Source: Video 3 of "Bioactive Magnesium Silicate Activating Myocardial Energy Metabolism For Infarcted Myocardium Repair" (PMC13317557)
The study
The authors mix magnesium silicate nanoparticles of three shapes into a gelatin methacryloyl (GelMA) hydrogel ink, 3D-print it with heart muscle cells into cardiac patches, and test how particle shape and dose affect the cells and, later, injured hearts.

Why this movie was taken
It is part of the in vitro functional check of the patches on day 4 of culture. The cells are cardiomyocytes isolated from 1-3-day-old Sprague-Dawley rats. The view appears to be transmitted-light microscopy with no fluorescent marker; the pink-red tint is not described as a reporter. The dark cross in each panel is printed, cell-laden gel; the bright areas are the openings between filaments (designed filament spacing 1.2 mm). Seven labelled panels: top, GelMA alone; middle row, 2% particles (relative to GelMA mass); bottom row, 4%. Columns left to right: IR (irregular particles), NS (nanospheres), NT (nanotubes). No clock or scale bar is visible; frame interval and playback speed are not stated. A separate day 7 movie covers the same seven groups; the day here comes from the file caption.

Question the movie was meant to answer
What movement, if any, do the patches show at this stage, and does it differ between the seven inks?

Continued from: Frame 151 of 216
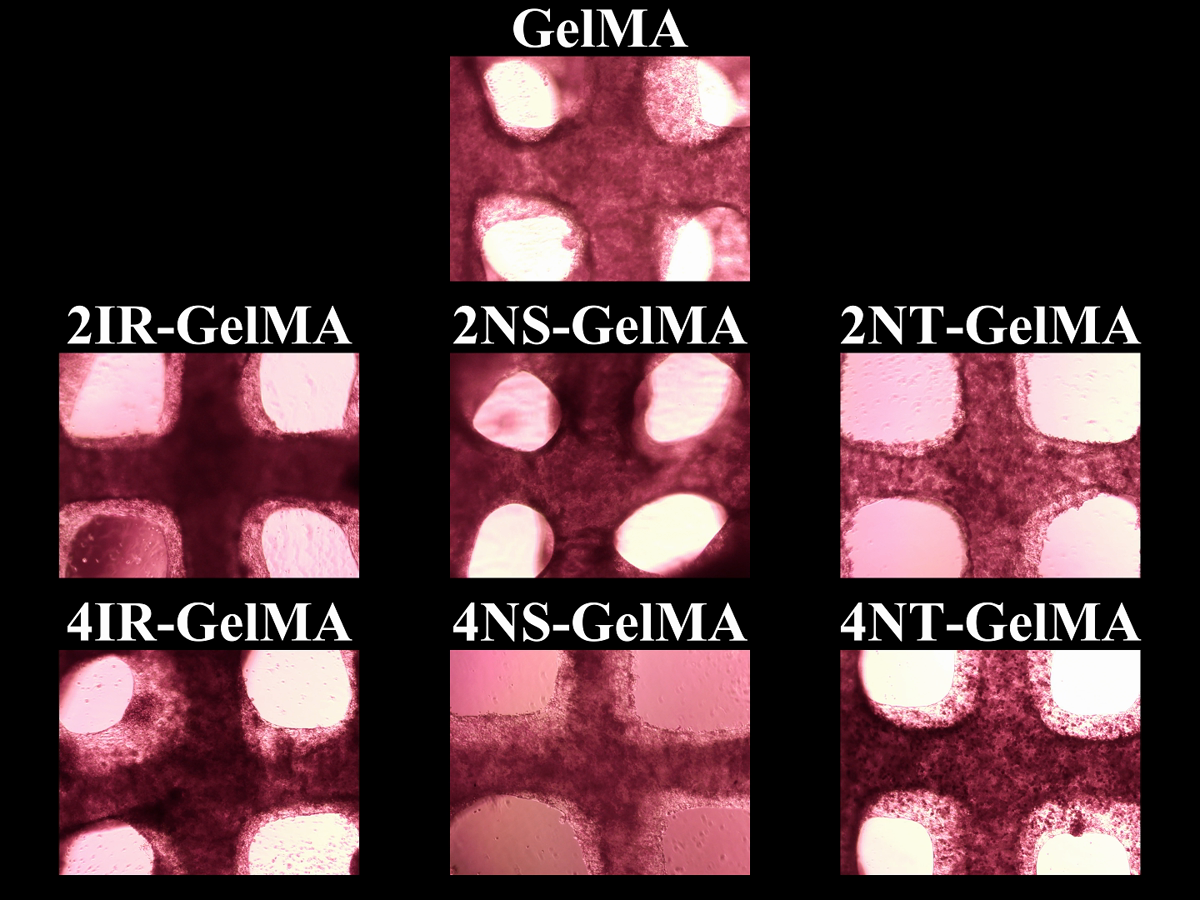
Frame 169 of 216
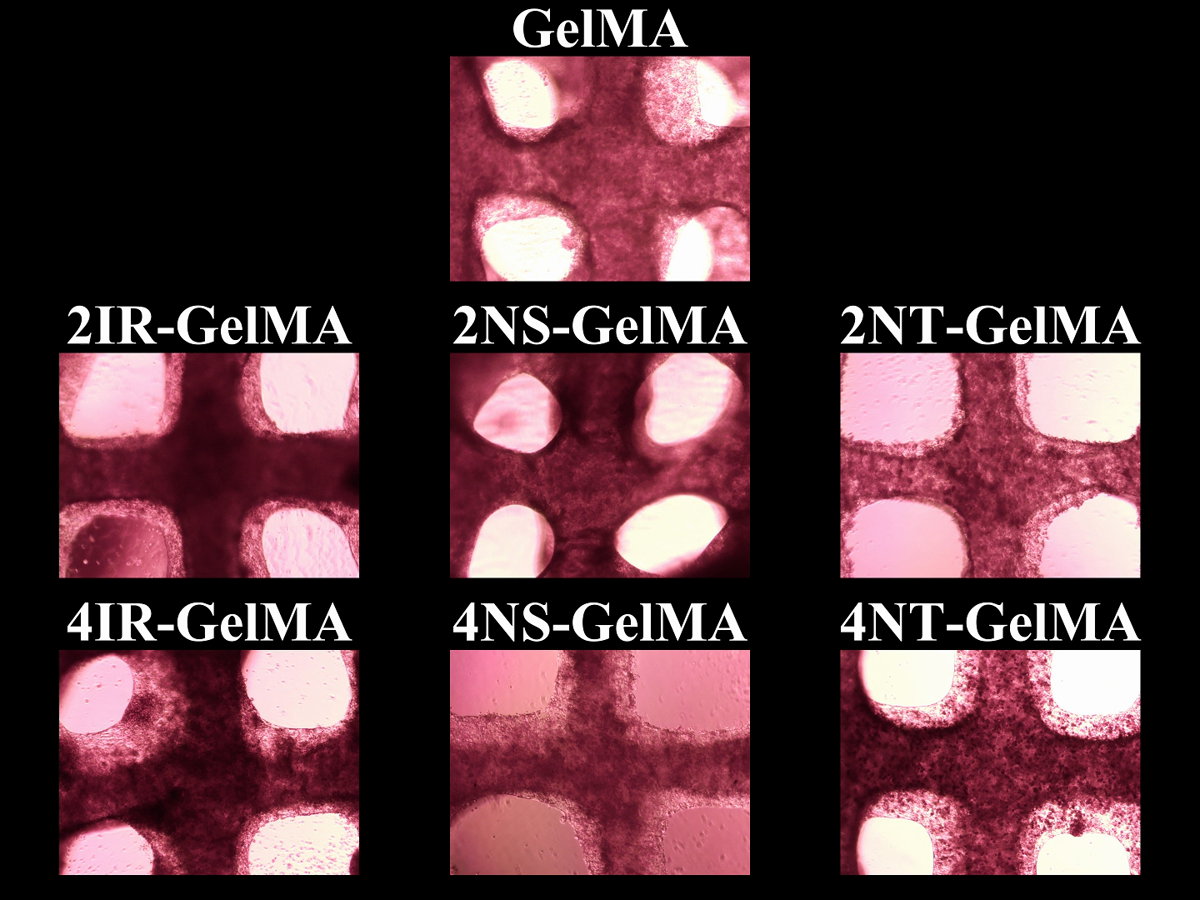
The cardiomyocytes in 2NS-GelMA are beating across the whole crossing: it pulls around frames 155–161, rests at 162–168 and is displaced again at 169. The margins of all the openings shift in the same direction with the gel between them, so their narrowing and broadening rims belong to this repeated displacement.

4NS-GelMA pulls near 155 and again at 169, GelMA alone near 162, and 4NT-GelMA several times. In 2IR-GelMA the rims also move, less regularly. The higher nanosphere dose is therefore not still; its excursion is simply smaller.

2NT-GelMA combines fast twitches with a slow one-way shift. Since the opening frames its gel has moved by about 2% of the distance between openings, while specks in the openings have moved much less. Cells could be slowly compacting or dragging the gel, but swelling, settling or flotation of the patch would also fit.

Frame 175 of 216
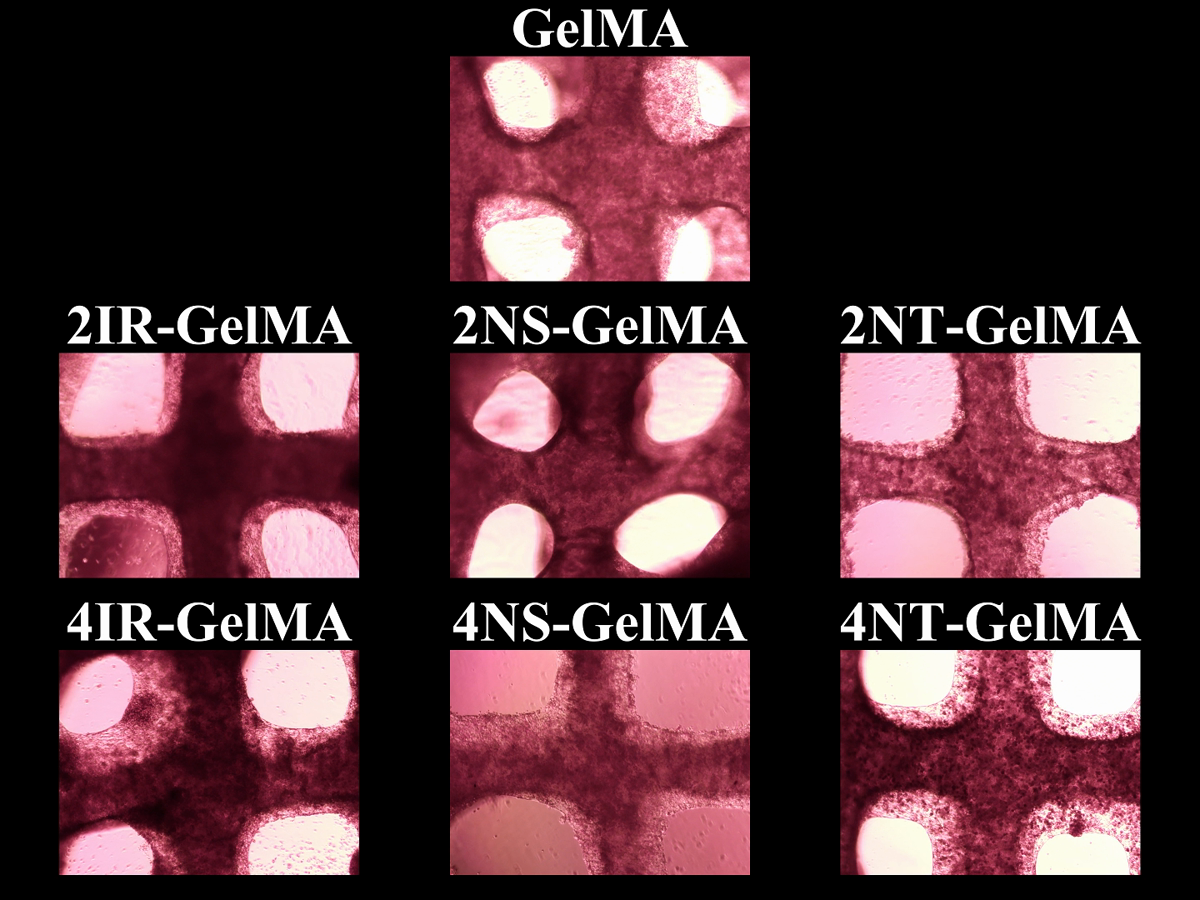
The cardiomyocytes in 2NS-GelMA relax from the pull at frame 169: the crossing is partly back at 172 and at rest by 175. The reversal takes two new pictures and includes both rims and inner gel, consistent with sarcomere lengthening and elastic recoil. As the excursion away from rest is usually the briefer part of each cycle, it is probably the shortening phase.

4NS-GelMA relaxes in step here, having also been displaced at 169. 4NT-GelMA, by contrast, relaxes by 172 and is moving out again at 175, in keeping with its shorter cycle. 2IR-GelMA shows only a small return, and 4IR-GelMA little.

Several inks thus show reversible pulling. What differs most is how far and how often the crossing moves, and one patch per ink cannot tell whether particle shape, dose or local anchorage sets those differences.

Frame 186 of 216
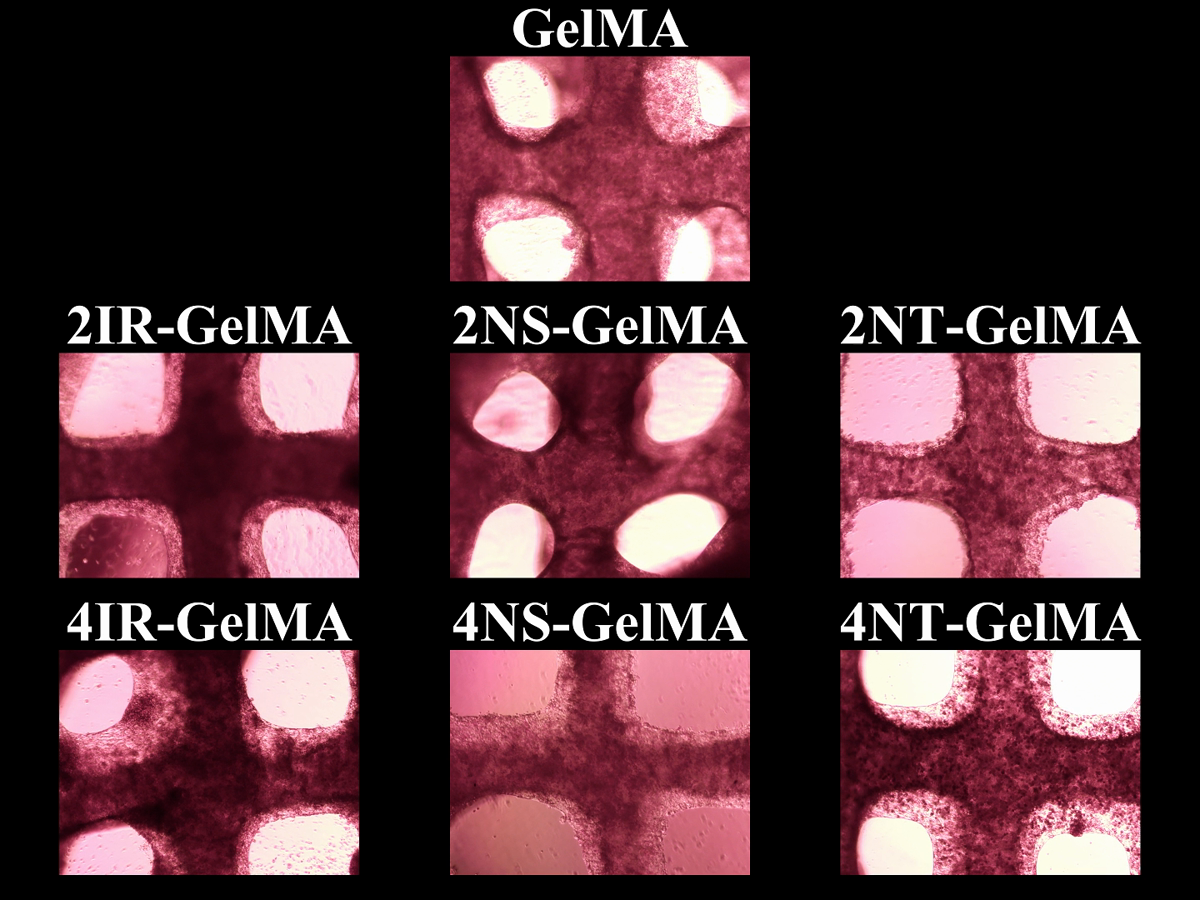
The cardiomyocytes in 2NS-GelMA deliver another full twitch. The crossing leaves rest around frame 179, is displaced at 182–185 and has recoiled at 186. It lies about 13 frames after the pull at 169, so the cycle is steady within the three- to four-frame sampling, not irregular.

4NS-GelMA pulls at the same time, near 182, while the specks lying in its openings stay fixed. GelMA alone and 4NT-GelMA reach their displaced positions at 186, when both nanosphere patches are relaxing. 2IR-GelMA hardly moves in this stretch, so its beating is either less regular or too brief to be caught at every cycle.

Regular recurrence suggests that one pacemaking region repeatedly captures the cells that move each visible crossing. Where that region lies cannot be read from this movement.

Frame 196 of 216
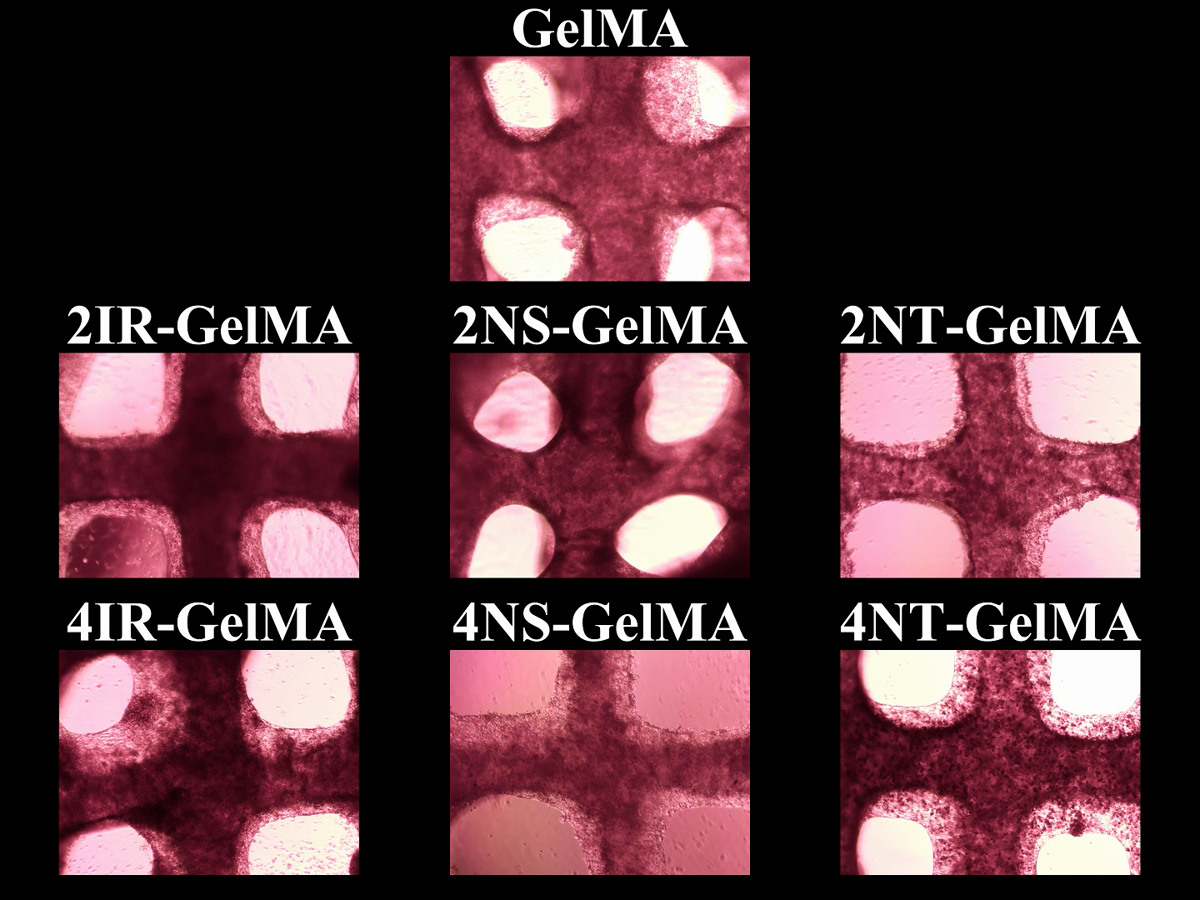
The cardiomyocytes in 2NS-GelMA rest at frame 189 and then pull the crossing again, which stays displaced from 193 to the end of the stretch. All opening margins and the mottled gel shift toward the same side as in earlier beats, so this is the contraction phase, probably, and not the relaxation of an unseen shortening.

4NS-GelMA and GelMA alone are also displaced at 196, by much less. 2IR-GelMA, nearly still in the previous stretch, pulls near 193 and returns by 196. 4NT-GelMA makes smaller shifts here, partly because its faster cycle falls between the recorded pictures.

The late pull in 2NS-GelMA is as well formed as earlier ones, so the beating has not run down during the movie.

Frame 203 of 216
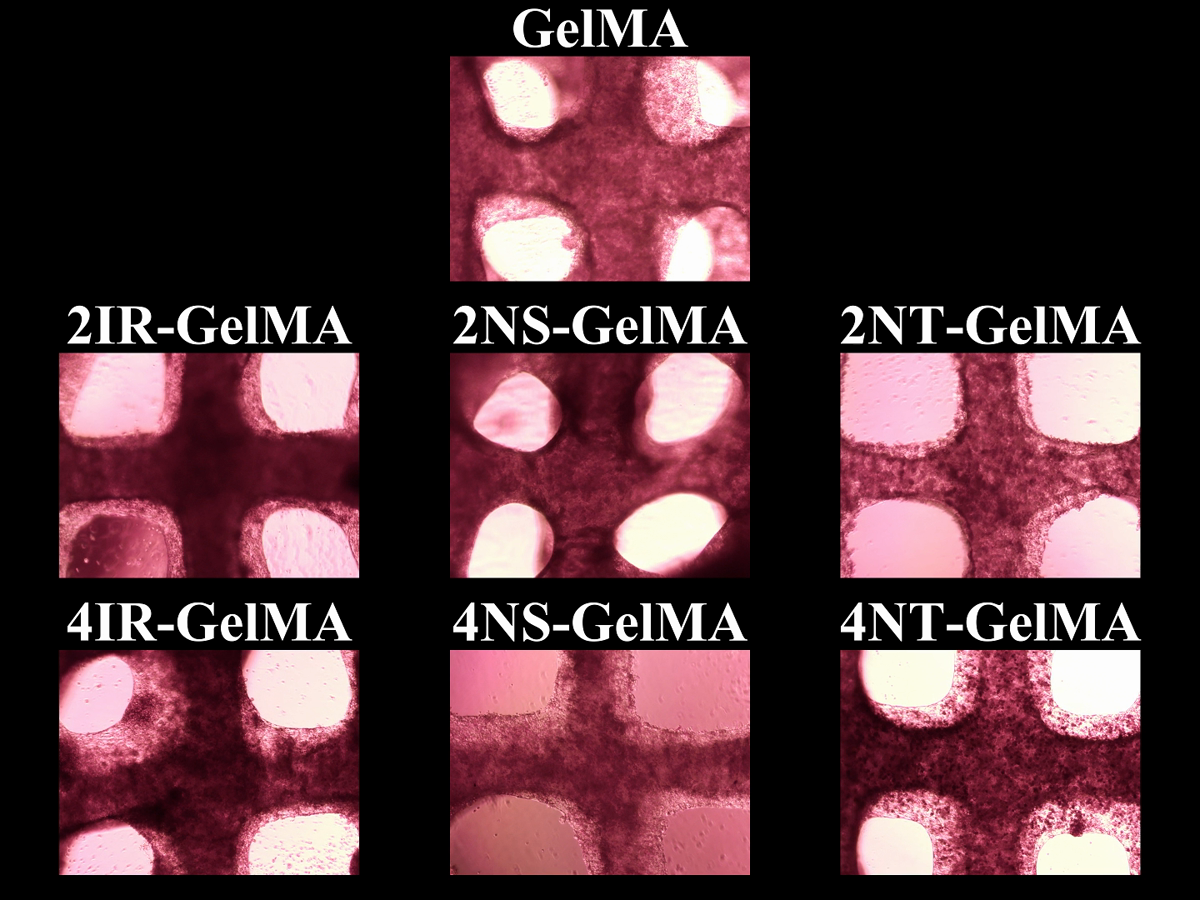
The cardiomyocytes in 2NS-GelMA relax. The crossing, displaced at frame 196, is back near rest at 199 and remains there at 203, with the opening edges and the gel between them returning together. This is the recoil of the beat seen in the last stretch, not a new shortening. The lack of visible bunching fits gel that is carried by tension from the arms or from cells beyond the field.

4NS-GelMA and GelMA alone relax over the same frames, whereas 4NT-GelMA and 2NT-GelMA reach displaced positions at 203. 2IR-GelMA also begins a shift by 203. Each patch therefore continues its own sequence.

The resting interval is important for the cells: it allows calcium to be cleared and sarcomeres to lengthen before the next discharge.

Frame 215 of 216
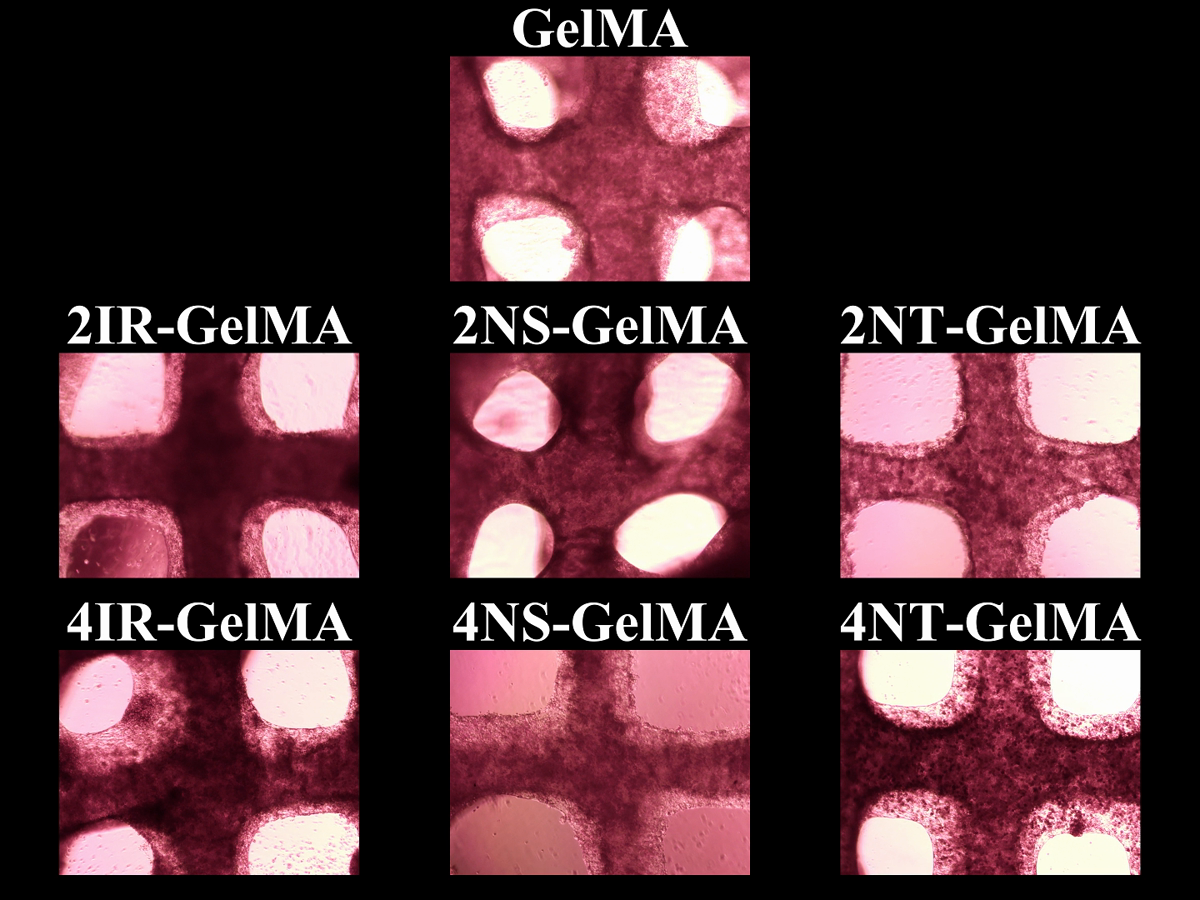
The cardiomyocytes in 2NS-GelMA beat once more before the movie ends: the crossing is displaced at frame 206 and has relaxed by 213. That makes about 17 pulls in 216 frames, one every 12 to 13 frames, with little change in size.

The other patches also move. 4NS-GelMA shifts every 13 to 14 frames, apart from a weak stretch near the middle, GelMA alone and 2IR-GelMA about every 11, and 4NT-GelMA about every 9. 2NT-GelMA repeats about every 7 frames, close to what the sparse pictures can follow, so that rate is uncertain. 4IR-GelMA has the weakest rhythm, at about 10 frames.

Cardiomyocytes are therefore contracting at day 4 in most, probably all, of the inks, including GelMA alone. Visible displacement is greatest in 2NS-GelMA and smallest in GelMA alone and 4IR-GelMA. Since gel stiffness and anchorage also set displacement, this difference does not by itself rank particle shape or dose by contractile force.

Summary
Neonatal rat cardiomyocytes embedded in gelatin can move a printed filament only if calcium-triggered shortening is strong, passes between coupled neighbours and reaches the gel through adhesions. At day 4 this happens in most, probably all, of the seven patches: their gel makes small, repeated out-and-back shifts from frame 1 to 215.

2NS-GelMA moves farthest. Its crossing shifts by about 1% of the distance between openings (of the order of 10 µm if the mesh kept its designed spacing), recoils, and repeats every 12 to 13 frames, about 17 times. 4NS-GelMA, 2IR-GelMA, 2NT-GelMA and 4NT-GelMA move less; GelMA alone and 4IR-GelMA move least. 4NS-GelMA has a weak stretch around frames 117–134, partly clouded by repeated pictures, and then resumes. In 4NS-GelMA the specks in the openings stay still while the gel moves, and the patches keep different rhythms, so a shared stage vibration does not explain the motion. 2NT-GelMA also drifts slowly in one direction.

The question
The movie answers this well for movement and poorly for ranking. The patches show rhythmic contraction and recoil, clearest in 2NS-GelMA and 4NT-GelMA and weakest in 4IR-GelMA. Shifts recur about every 11 frames in GelMA alone and 2IR-GelMA, 12 to 13 in 2NS-GelMA, 13 to 14 in 4NS-GelMA, 9 in 4NT-GelMA, 10 in 4IR-GelMA and 7 in 2NT-GelMA. New pictures arrive only every three or four frames, so the fastest values may be misread, and beats per minute cannot be given without the playback speed.

Size and pace therefore differ between inks, but not in a simple order: the higher nanosphere dose moves less than the lower, and the two irregular-particle doses differ too. One patch per ink, with unknown anchorage and stiffness, cannot assign this to particle shape or dose. The companion day 4 calcium movie shows repeated fluorescence rises in all seven groups, which agrees with active cells but is not from the same moments. In other work, GelMA-based cryogels with neonatal rat cardiomyocytes, with or without conductive particles, were contracting spontaneously by day 3 (PMC7019164).

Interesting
In 2NS-GelMA the opening edges and the gel between them move together, with little bunching. The visible crossing may be carried by tension from its arms or from cells outside the field (moderate confidence in the shared motion, low about its source). A slight top-to-bottom delay looks alike in the four patches where it was compared in detail, and probably comes from camera readout, so it is not evidence of a spreading wave. Faster imaging of the whole patch with calcium, before and after blebbistatin, would locate the active region.

In GelMA alone the movement is strongest on one side and fades across the crossing. A small coupled group may be straining its neighbourhood, although firmer anchorage on the other side would look similar (low to moderate confidence). Connexin-43 and troponin staining of the filmed region, with local stiffness mapping, would separate these.

In 2NT-GelMA the gel shifts slowly by about 2% of the distance between openings on top of its twitches, while specks in the openings shift much less. Cells may be remodelling or dragging the gel, or the patch may be swelling or settling (moderate confidence in the drift, low about cause). Comparing a cell-free 2NT print and a blebbistatin-treated patch would test it.

